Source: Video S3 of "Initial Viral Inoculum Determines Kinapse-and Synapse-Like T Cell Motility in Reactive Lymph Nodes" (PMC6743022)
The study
The authors inject a low or high dose of the virus LCMV into the mouse foot hock, film transferred T cells in the draining popliteal lymph node by intravital two-photon microscopy, and compare their movement with activation markers.

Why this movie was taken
It is the 48 h time point after low-dose infection (LCMV clone 13, 1–10 × 10² pfu) in a C57BL/6 mouse. Three T cell populations were transferred one day before infection: polyclonal control T cells (white), P14 CD8+ T cells specific for LCMV gp33-41 (green) and SMARTA CD4+ T cells specific for LCMV gp61-80 (blue). High endothelial venules, labelled with MECA-79 antibody, are orange. Antigen-presenting cells are not labelled. Arrowheads point to example P14 (filled) and SMARTA (empty) cells. Single panel, volume-rendered from z-stacks of 11–16 planes 4 µm apart, taken every 20 s; printed clock (min:s) 00:00 to 19:40. Scale bar 20 µm.

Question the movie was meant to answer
How do virus-specific and control T cells move in the draining lymph node at this time and dose, and do the three populations differ?

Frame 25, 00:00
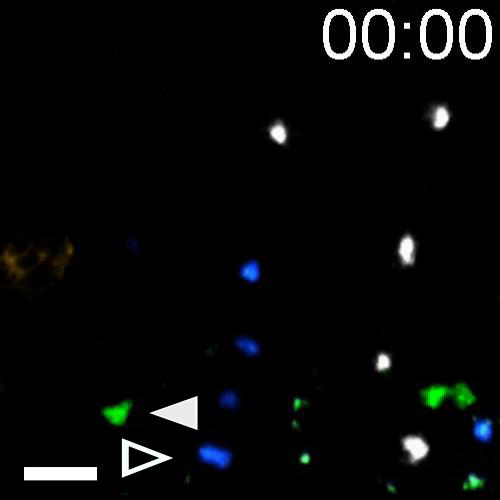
The popliteal node's T cell zone brings rare antigen-specific T cells together with antigen-presenting cells draining from the infected foot. T cells enter through high endothelial venules and, in other work, crawl along the stromal and dendritic cell network at roughly 10–15 µm/min (PMC8465463), driven partly by CCR7 ligands (PMC4865483), until T cell receptor signalling tells them to stop. Stopping prolongs contact, and in other systems primed cells later regain speed and divide (PMC8465463).

Here the polyclonal cells provide the baseline, since few should recognise LCMV, while P14 cells read viral peptide on MHC class I and SMARTA cells on class II. With a low dose, presenting cells are probably scarce, so at 48 h each population could be searching, arrested or already released. Because those cells are unlabelled, arrest can only be inferred from movement.

All three populations share this region, with a MECA-79-positive venule segment at its edge. Several polyclonal cells are compact or slightly elongated; the marked SMARTA cell is elongated and the marked P14 cell angular. Two other P14 cells, each about the size of the marked one, touch, perhaps sharing a presenting cell, recently divided or merely passing. Some small P14-channel fragments are bright in other channels too, so they are probably autofluorescent material or debris rather than T cells. Shape alone cannot reveal speed, so motility remains open.

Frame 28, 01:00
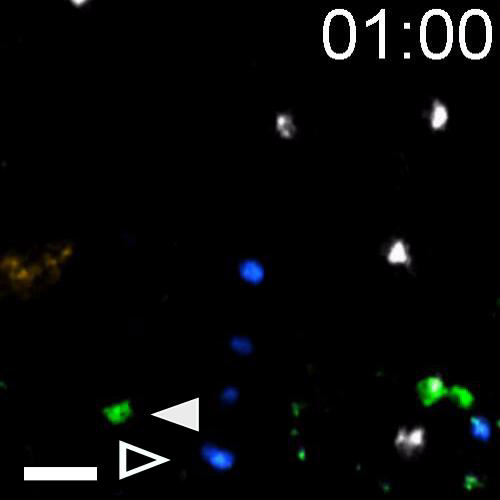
Over this first minute most of the virus-specific cells stay in place, while one polyclonal cell migrates. That small cell covers about 15 µm, first deeper into the cluster and then sideways, until it overlaps one of the paired P14 cells. This is within the speed range of naive T cells scanning the node, so this area still supports fast crawling. The overlap could be a brief contact or the cell passing above or below, since the view is a projection. Another polyclonal cell appears at the border.

The marked P14 and SMARTA cells shift by only about 1 µm, near the residual tissue drift, yet the P14 cell keeps changing outline, so its cortex remains active without net travel. Such confinement would fit T cell receptor stop signals from unlabelled presenting cells. However, the other polyclonal cells also move only about 1–3 µm, and the largest becomes two-lobed, so slowness alone does not yet identify antigen recognition. The P14 pair stays together, which makes a merely passing encounter less likely.

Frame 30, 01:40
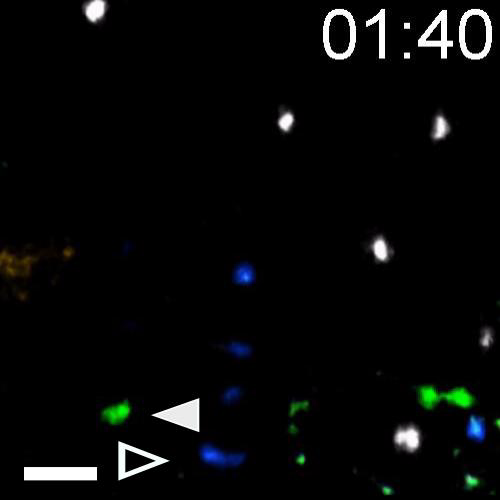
The polyclonal cells are behaving like scanning T cells that pause and then move on. The small cell that overlapped the P14 pair leaves within 20 s and, if the cell now beyond the pair is the same one, travels nearly 20 µm in 40 s, fastest in the second half. Any contact was therefore too brief to suggest antigen recognition. Another polyclonal cell, slow before, advances about 5 µm, so its earlier slowness was probably a pause rather than arrest, and the newcomer at the border crawls in by a few micrometres.

The virus-specific cells remain confined but not inert. The marked SMARTA cell lengthens from about 9 to 12 µm by pushing out one end while the other stays in place, which could be the start of crawling or probing from a tethered position. The marked P14 cell barely moves. One paired P14 cell briefly extends a process, then retracts it, while a thin bridge still joins the pair. That bridge could be a contact process or a remnant of division; neither is established.

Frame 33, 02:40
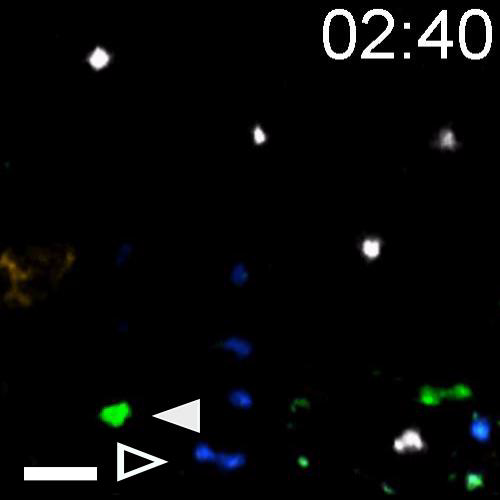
The populations now diverge more clearly: some polyclonal cells keep crawling while the virus-specific cells stay confined. One control cell, which entered at the border, migrates steadily, about 13 µm in a minute in nearly equal steps, a normal speed for a T cell scanning stroma and dendritic cells. Another covers about 8 µm and speeds up as it goes. Two more advance only about 3–4 µm and the largest changes lobes on the spot, so control motility remains mixed. The fast cell beyond the P14 pair has left the imaged volume.

The marked P14 cell reshapes without travelling, and most SMARTA cells move 1–3 µm. The marked SMARTA cell stretches to about 14 µm and narrows into two lobes, with little net displacement. It may be pulling against an adhesive contact, though two overlapping cells or division are possible. The P14 bodies stand about 9–10 µm apart. They are nearly separate at 02:00 and 02:20, then a broader bridge returns by 02:40, which does not look like steady abscission and fits two cells in a dynamic contact better. Antigen-driven arrest is increasingly plausible but still inferred.

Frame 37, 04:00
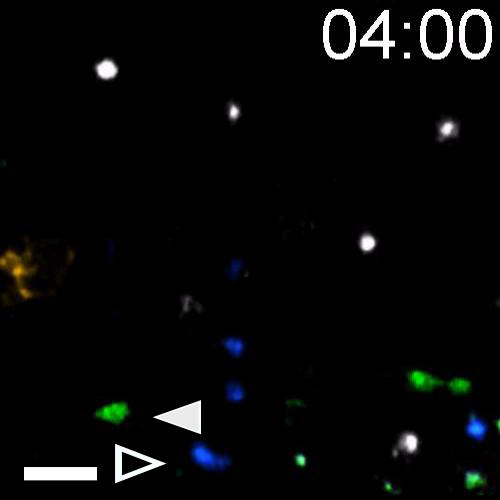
The control cells slow down over this interval, so the contrast between populations narrows. One small polyclonal cell still crawls steadily, about 10 µm in 80 s. Another advances about 4 µm, and the rest only 0-3 µm, rounding up or changing outline on the spot. Pausing is therefore common even without expected antigen recognition, which makes short-term slowness a weak sign of arrest. A faint polyclonal cell appears between the venule and the SMARTA cells, probably rising into the imaged depth; nothing shows it leaving the vessel.

The marked SMARTA cell draws its far lobe back between 03:00 and 03:20 and shortens to about 11 µm, while its other end holds still. This favours one anchored cell probing and retracting over the two cells or division suggested earlier. The marked P14 cell stays put. In the P14 pair, one body shifts about 4 µm and the spacing widens to about 10 µm, leaving a thinner, tapered bridge. The cells may be pulling apart, though abscission remains possible.

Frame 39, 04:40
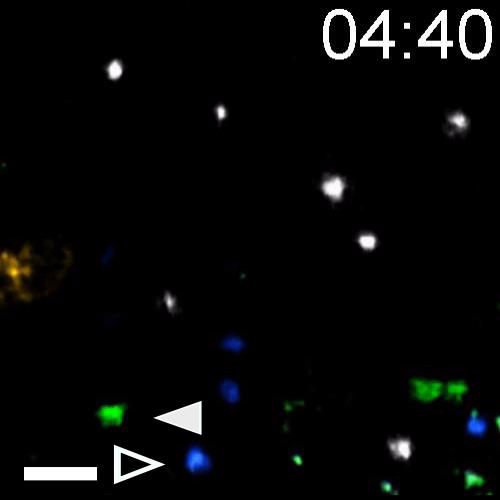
A polyclonal T cell crawls into the imaged layer, showing that fast scanning is still possible here. Starting as barely detectable specks, it brightens at each step and covers about 14 µm in 40 s, so it was probably rising through the tissue. Its neighbour stays put, and most other control cells move only about 2-4 µm. The faint cell near the venule brightens and moves about 5 µm toward the vessel, giving no support to recent exit from it.

The marked SMARTA cell finishes retracting: its extension is pulled in, it shortens from about 11 to 7 µm, and its centre shifts about 3 µm toward the formerly steady end. That end also advances slightly, so anchoring there is looser than I suggested. Another SMARTA cell fades, probably leaving in depth. The marked P14 cell reshapes without travelling. The P14 pair closes back to about 8 µm as its bridge shortens into near-contact, arguing against the steady separation I proposed and favouring a prolonged, dynamic association.

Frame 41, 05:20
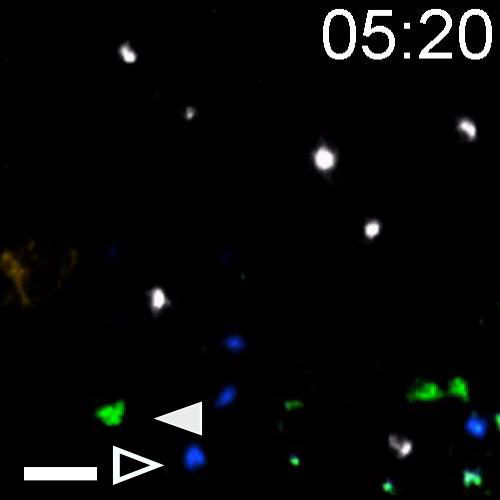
The control cells speed up again after their slow spell, while the virus-specific cells remain confined, so the populations separate once more. The largest polyclonal cell moves only about 2 µm at first, forming a broad front and a narrow tail, then advances about 6 µm in the next 20 s, consistent with polarising before crawling. Two others also take their larger step second, totalling about 6 and 8 µm; the farther-moving one dims, probably leaving in depth. Other controls move 0-4 µm, so pausing persists. The control cell near the venule keeps creeping toward it and brightens, though the venule's own signal weakens, suggesting some shift in depth.

The marked P14 cell becomes lobed on the spot, and the marked SMARTA cell stays compact, moving about 1 µm. Another SMARTA cell lengthens and turns without travelling far. The P14 bodies press together, then part to about 9 µm, again favouring reversible contact over steady abscission. Antigen recognition is probable but unproven.

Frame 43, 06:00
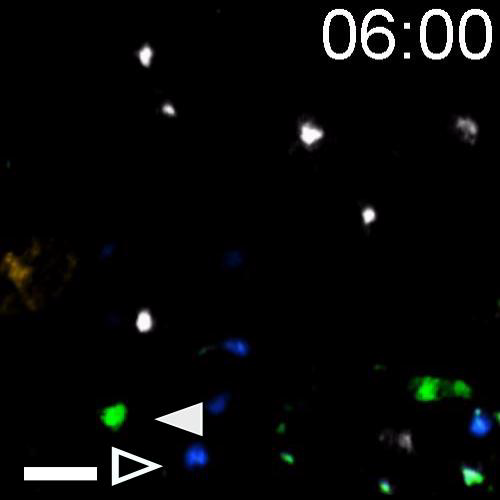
The control cells now crawl more widely, and the polarised one commits to migration. The largest polyclonal cell advances about 5 µm and then 3 µm in the direction it had adopted, a normal scanning speed. Two others barely move at first, then step about 3 and 5 µm, again pausing before they go. The cell that dimmed earlier brightens while still crawling, so it had not left the volume as I suggested. The control near the venule moves about 2 µm and then 6 µm, but its longer step runs mostly alongside the vessel, so the earlier approach need not mean attraction to it. Two other controls fade with little travel, probably shifting in depth.

The marked P14 cell rounds up and the marked SMARTA cell becomes slightly lobed, both within about 1 µm. One SMARTA cell drifts about 3 µm as it dims, so not all are fixed. The P14 pair stays 8–9 µm apart and regains a broad, faint connection, extending its prolonged association. This contrast fits antigen-dependent retention, but the presenting cells remain unseen.

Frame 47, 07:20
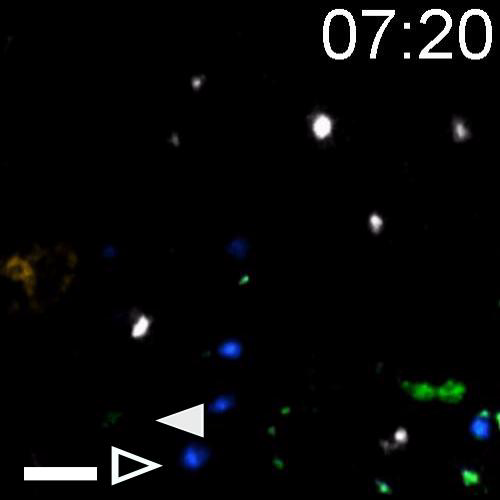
The marked P14 cell, confined until now, loses nearly all its signal within 20 s. It is bright and in place at 07:00, but only a faint trace remains there at 07:20, while the nearby marked SMARTA cell stays bright, so a general focus shift is unlikely. It may have slipped out of the imaged depth, or its membrane may have ruptured and released the label; this view cannot separate release from arrest from cell death.

Control cells show why path matters as much as speed. One small cell keeps a fairly steady course, about 16 µm in 80 s, dimming as it goes. The largest advances about 7 µm, then steps back about 3.5 µm and rounds up, so its migration was not as committed as I suggested. Another reverses repeatedly, and the control near the venule stalls.

The marked SMARTA cell still stretches and shortens on the spot. The P14 bodies draw in to about 8 µm with a narrow junction, still associated but not fixed.

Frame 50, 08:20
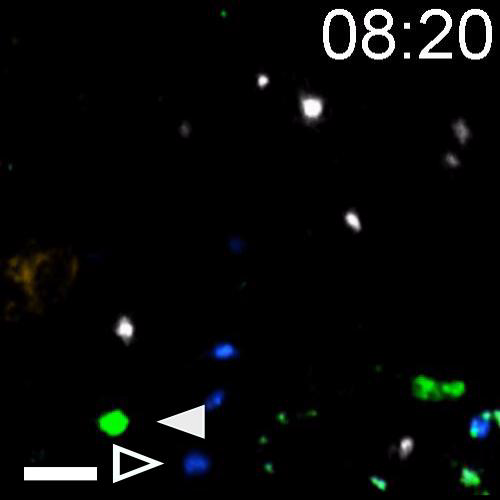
The marked P14 cell returns to view in its old position, so it neither ruptured nor crawled away from that site. Its patchy signal at 07:40 fills in and brightens to a rounded body about 8 µm across by 08:20. It probably slipped briefly beyond the imaged depth, whether by its own movement or local tissue motion; this weakens my suggestions of death and release from arrest. Its lateral confinement still fits antigen-dependent retention.

Control cells show the stop-and-go crawling of scanning T cells. One small cell covers about 18 µm in 60 s on a nearly straight path. Another extends a side process by 08:00, then its body advances about 5–6 µm that way, as expected when protrusion leads translocation. The largest control shifts little, then steps about 5 µm.

The marked SMARTA cell moves only about 2 µm. The P14 pair changes outline strongly but remains joined, about 8 µm apart, showing sustained association without immobility.

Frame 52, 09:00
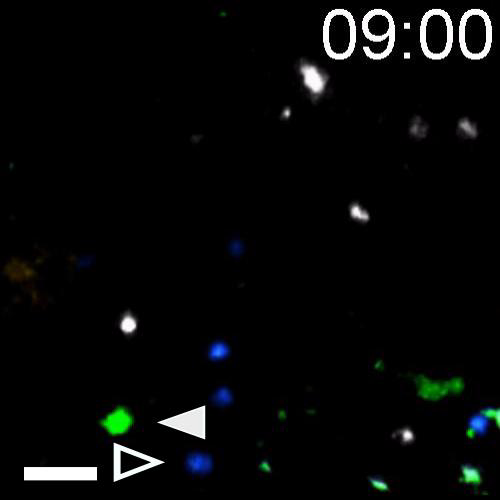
Neighbouring control cells separate quickly while the P14 pair stays joined, which strengthens the contrast in how long encounters last. Two controls start about 8 µm apart. One then crawls about 7 µm in each 20 s step, turning between steps, while the other moves only about 1 µm per step. Another small control covers about 11 µm in 40 s, passing the largest control without slowing to meet it. That large cell advances about 2 µm, then elongates and moves nearly 6 µm, again migrating after a near-pause. Other controls shift only 2–4 µm, so stop-and-go behaviour persists.

The P14 bodies draw in to about 6–7 µm. One extends a thin process away from its partner, which shortens and fades by 09:00, so the cells are still probing while associated. The marked P14 cell regains an angular outline, and both marked cells move about 1 µm or less. This fits antigen-dependent retention, though a shared presenting cell remains a guess. A SMARTA cell becomes clearer beside the venule as the vessel's signal weakens, so a depth change is likelier than fresh entry.

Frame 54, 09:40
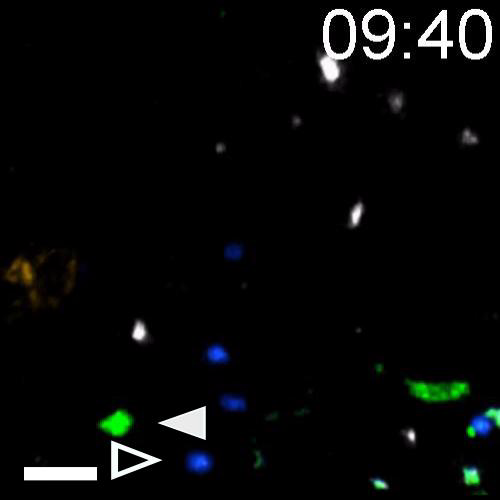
The two P14 cells change most, parting and then pressing together. They stand about 10 µm apart by 09:20, but instead of the link thinning, the middle fills in, leaving a continuous band about 18 µm long with no clear constriction. The band covers only about 1.6 times the area of the marked P14 cell, so one large, stretched cell is possible. However, the two bodies were nearly separate at 05:40 and 06:20, so two flattened, overlapping cells are likelier. This refilling also argues against abscission in progress and supports a lasting contact whose shape keeps changing.

The control cells keep alternating pauses and steps. The largest rounds up, then elongates and advances about 5 µm; another moves about 2.5 and then 7 µm. A faint one crawls steadily, about 7 µm in 40 s, while another turns its long axis without travelling.

Both marked cells stay within about 1 µm, though one SMARTA cell elongates and shifts about 3 µm. The MECA-79-positive venule wall sharpens around a dark interior, probably its lumen, as the adjacent SMARTA cell fades, supporting a depth change over entry.

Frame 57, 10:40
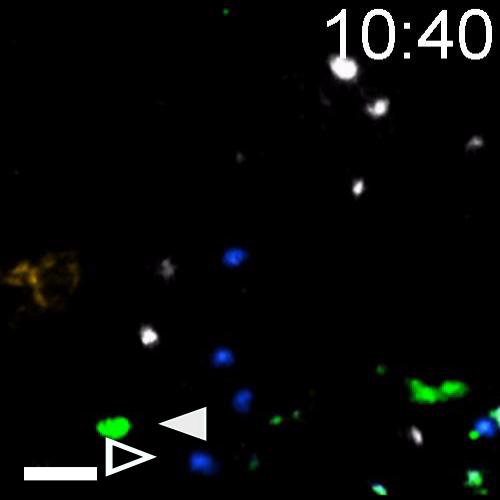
The two P14 cells regain separate lobes without leaving their site, as expected of closely apposed cells that keep changing shape. They remain a filled band through 10:20, then narrow to a waist by 10:40, with lobes about 7 µm apart. One bilobed cell contracting remains possible, and this reversible reshaping does not look like division being completed.

Controls mostly crawl slowly but persistently. One advances about 7 µm in the minute in small, similar steps; another moves about 6 µm while brightening sharply and putting out a side lobe, so it is probably also moving in depth. A faint control covers about 10 µm before nearly fading out, and a new one appears near the venule, though nothing shows it leaving the vessel. The largest broadens and shifts about 4 µm.

The marked P14 cell flattens and the marked SMARTA cell stays put, each within about 1 µm. Another SMARTA cell turns its axis and shifts only about 3 µm, consistent with active confinement.

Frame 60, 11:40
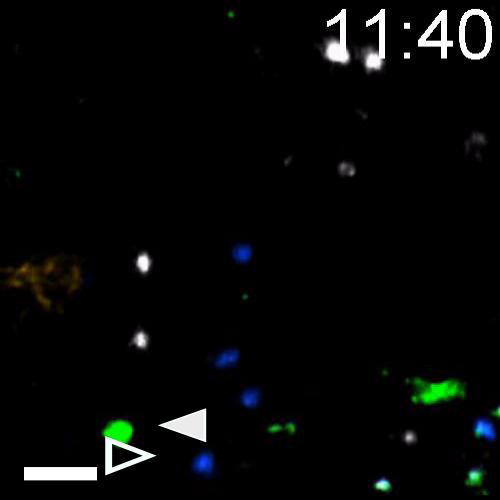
Control cells again scan in bursts, and when two meet they quickly part. One crawls about 4 µm, then 7 µm, and reaches the largest control by 11:20, but they are already separating by 11:40 as the mover continues, roughly 13 µm in the minute. Such a fleeting touch fits chance contact between crawling cells. Another control steps about 4 µm, then nearly stops and dims, probably leaving in depth. The faint control near the venule, if it is the same cell, moves about 8 µm toward the vessel, then brightens sharply with little lateral travel. It was probably already in the tissue and shifted in depth, which argues against fresh exit from the vessel.

The two P14 cells lose their waist and press into a filled, ragged-edged band about 15 µm long, so their contact persists even as its outline changes. The marked P14 cell rounds up and the marked SMARTA cell stays compact, both shifting little beyond tissue drift. Active shape change without travel still fits antigen-dependent retention.

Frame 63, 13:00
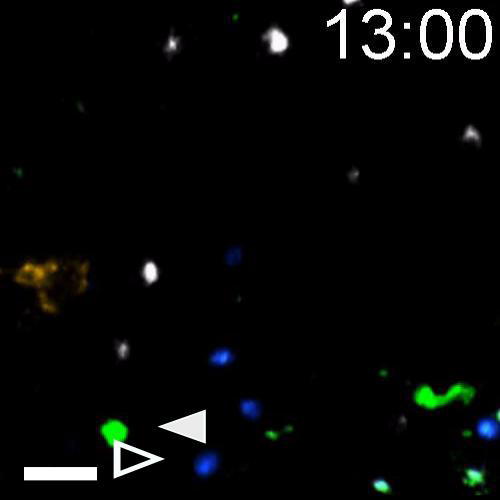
The two control cells that touched earlier now crawl apart, so their meeting left no visible hold on either. One covers about 17 µm in 80 s on a nearly straight path; the other covers slightly more, turning in its last 20 s as it reaches the border of the field. At roughly 12–14 µm/min, both match naive T cells scanning the node. Another control brightens beyond them while moving about 8 µm in 20 s, probably rising into the imaged layer. Controls near the venule shift only about 3–6 µm, so motility remains uneven.

The joined P14 cells stay at their site but become asymmetric: one end gathers into a rounded body by 12:40, and by 13:00 a thinner, curved arm extends from it, making the pair about 17 µm long. Seen alone, this shape could be one cell with a long process, but after the earlier near-separations it is more likely one rounded cell beside a stretched partner. The marked P14 and SMARTA cells stay within about 1–2 µm, consistent with antigen-dependent retention. One SMARTA cell shifts about 3 µm and another dims, so their confinement is not rigid.

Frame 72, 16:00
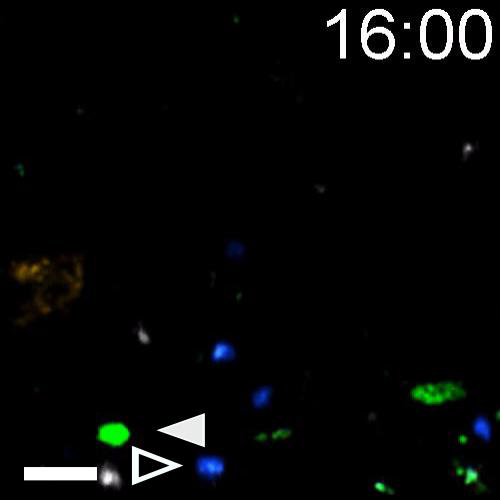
Control T cells keep trafficking through this region while virus-specific cells hold their sites. The control that had reached the border is probably the one that comes back by 13:20, so the same two controls seem to meet again. They overlap at 13:40, are still touching at 14:00 and are about 10 µm apart by 14:20, then crawl out in the same direction, roughly 10–12 µm in 40 s. Another covers about 22 µm in 80 s, fading as it goes, probably into deeper tissue. The bright control near the venule pauses until 14:20; a faint cell 7 µm farther from the vessel by 15:00 is probably the same one, so the venule does not hold it. A new control appears beside the marked P14 cell by 15:40; the 16:00 image appears to repeat that one, so any pause cannot be judged.

The marked P14 and SMARTA cells end within about 1–2 µm of where they began, still consistent with antigen-dependent retention. A neighbouring SMARTA cell creeps over 4 µm. The P14 pair parts into two bodies about 10 µm apart at 13:20, rejoins by 13:40, then flattens into a patchy oval about 15 µm long, which supports two cells in reversible contact. A small P14-channel particle leaves the side of a SMARTA cell, moves about 5 µm away by 14:20 and starts back, possibly carried by an unlabelled cell.

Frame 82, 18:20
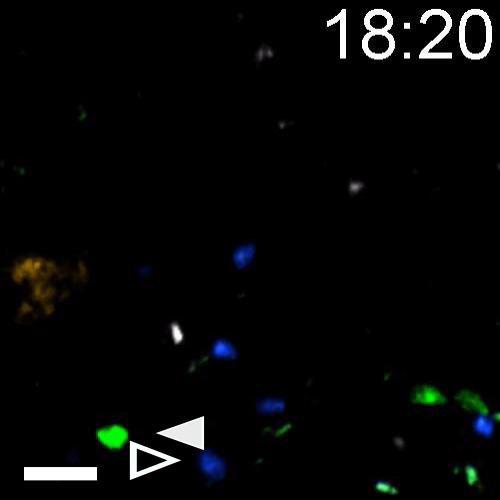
The two P14 cells now separate and stay apart, so their long association loosens. They stretch to about 17 µm with a thin link by 16:40, show a gap with centres about 10 µm apart at 17:00, and by 18:20 lie about 12 µm apart. Earlier gaps closed again within 20–40 s, but this one has lasted at least 80 s, which favours two cells parting; very late division cannot be excluded. One body now touches a SMARTA cell in projection, though a shared presenting cell remains a guess.

The marked P14 and SMARTA cells still hold their sites, consistent with antigen-dependent retention. Confinement is looser elsewhere: one SMARTA cell, creeping since the early minutes, lies about 13 µm from its first position at 18:00 before edging back. A faint SMARTA cell creeps about 7 µm away from the venule; since it was already in the tissue when it appeared, it does not show entry.

Among controls, one probably advances 13 µm in 40–60 s, then lingers, drifting back only about 5 µm. Another enters and covers about 10 µm in 20 s, while the one beside the marked P14 cell is a faint trace at 16:20 and gone by 16:40.

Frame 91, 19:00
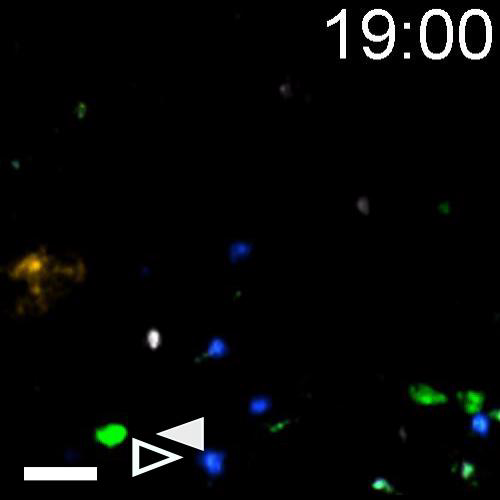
The two P14 bodies remain apart, so the loosening of their association has lasted another 40 s. Their centres stay about 12 µm apart with no visible bridge; one body elongates, while the other rounds up, brightens and keeps touching the SMARTA cell in projection. A nearby presenting cell could be holding both, but none is visible. The marked P14 and SMARTA cells shift no more than about 1 µm, near tissue drift, and still fit antigen-dependent retention. Another SMARTA cell shortens as it moves about 3 µm, while the one that had been creeping from the venule now pauses.

Controls keep scanning, at varied speeds. The bright one dims and puts out a faint process, then brightens and rounds up after about 6 µm in all, suggesting movement in depth as well. Another advances about 5 µm; a third, if correctly matched, covers about 3 and then 8 µm. Pausing therefore occurs in every population, but long displacement mainly in controls.

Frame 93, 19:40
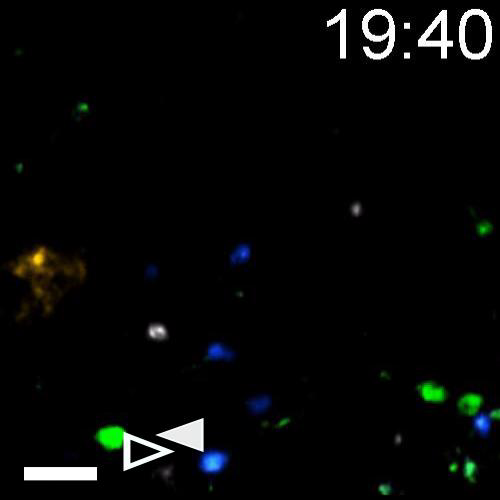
Most virus-specific cells end the movie still confined, but one small P14 cell may be crawling. Its signal nearly vanishes at 19:20, then a rounded body appears about 12 µm away at 19:40, with a thin process toward the faint intermediate position. If these are the same cell, it moved as fast as a scanning control, so P14 retention is not universal.

The former P14 pair stays separate at about 11 µm. The elongated body rounds up, and its partner keeps touching the SMARTA cell. The marked P14 and SMARTA cells shift about 1 µm or less, and other SMARTA cells reshape or dim with under 2 µm of travel.

Controls remain mixed: one moves about 7 µm while fading, another enters and covers about 5 µm, and three shift only about 2 µm. Overall, P14 and SMARTA cells share mostly local movement while controls alternate pauses with longer runs. This fits antigen-dependent retention of both populations 48 h after low-dose infection, but unlabelled presenting cells leave its cause, and any release from arrest, unproven.

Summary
At 48 h after low-dose infection, control T cells still scan this region of the node, while most virus-specific cells stay local. Polyclonal controls pause, polarise and run: one covered about 17 µm between 11:40 and 13:00. Meetings at about 11:20 and 13:40, probably between the same two cells, ended within a minute. Several controls left the imaged volume and others replaced them.

P14 and SMARTA cells reshaped actively with little travel. The marked SMARTA cell extended to about 14 µm by 02:40 and had retracted by 04:40. The marked P14 cell nearly disappeared at 07:20 and was back in place by 08:20, probably after a depth shift. It ended about 6 µm from its start, partly perhaps by tissue drift, since the venule shifted too. Two P14 cells touched, briefly parted and rejoined until about 17:00, then stayed apart.

In other work, T cell receptor signals from antigen-presenting cells impose such stopping (PMC8465463), and that probably explains this confinement. The venule gave no clear evidence of T cell entry.

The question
The movie answers this largely. Between 00:00 and 19:40, controls that could be followed for 5 min or more averaged about 4–10 µm/min, with faster bouts (01:00, 08:20, 13:00). SMARTA cells averaged about 2–4 µm/min, the marked P14 cell about 1.5 and the reshaping P14 pair about 3. In the study's uninfected-node movie, all three populations crawled at about 10–13 µm/min, so P14 and SMARTA cells are not slow by nature. The controls here are also slower than there, so something besides antigen, or the region filmed, may slow every cell. The virus-specific populations differ from controls but not clearly from each other.

Exceptions blur this. One SMARTA cell lay about 13 µm from its start at 18:00, and a small P14 cell may have moved 12 µm between 19:00 and 19:40. One control near the P14 pair stayed within about 5 µm until 08:20, and another, near the field's edge, within about 8 µm past 09:00. Few cells, one field and unlabelled presenting cells leave the cause of confinement unproven.

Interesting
1. The two P14 cells part after a long, reversible association, and one ends touching a SMARTA cell (17:00, 19:40). They may share a presenting cell, which would matter because CD4 help needs both T cells to meet the same presenting cell (PMC5501581), or be late-separating daughters. Contact is only in projection, so confidence is low. Labelled dendritic cells, a nuclear reporter and finer z-sampling would distinguish these.

2. The marked P14 cell changes from angular (00:00, 04:40) to large and rounded (08:20, 13:00). This could reflect activation-driven growth, approaching division or weaker adhesion. Rounding is fairly clear, but brightness and depth affect apparent size. Volume measurements with a calcium or cell-cycle reporter would test it.

3. Fragments with P14-channel signal persist near the lower P14 and SMARTA cells, some also bright in other channels. They are not all static: one particle about 3.5 µm across leaves a SMARTA cell's side, wanders several micrometres and returns (13:40, 14:20, 16:40). Unlabelled phagocytes, autofluorescent or carrying engulfed label, would explain both. Confidence is moderate that they are not intact T cells, low on identity. Imaging a node without transferred cells, then labelling macrophages and dendritic cells, would help.

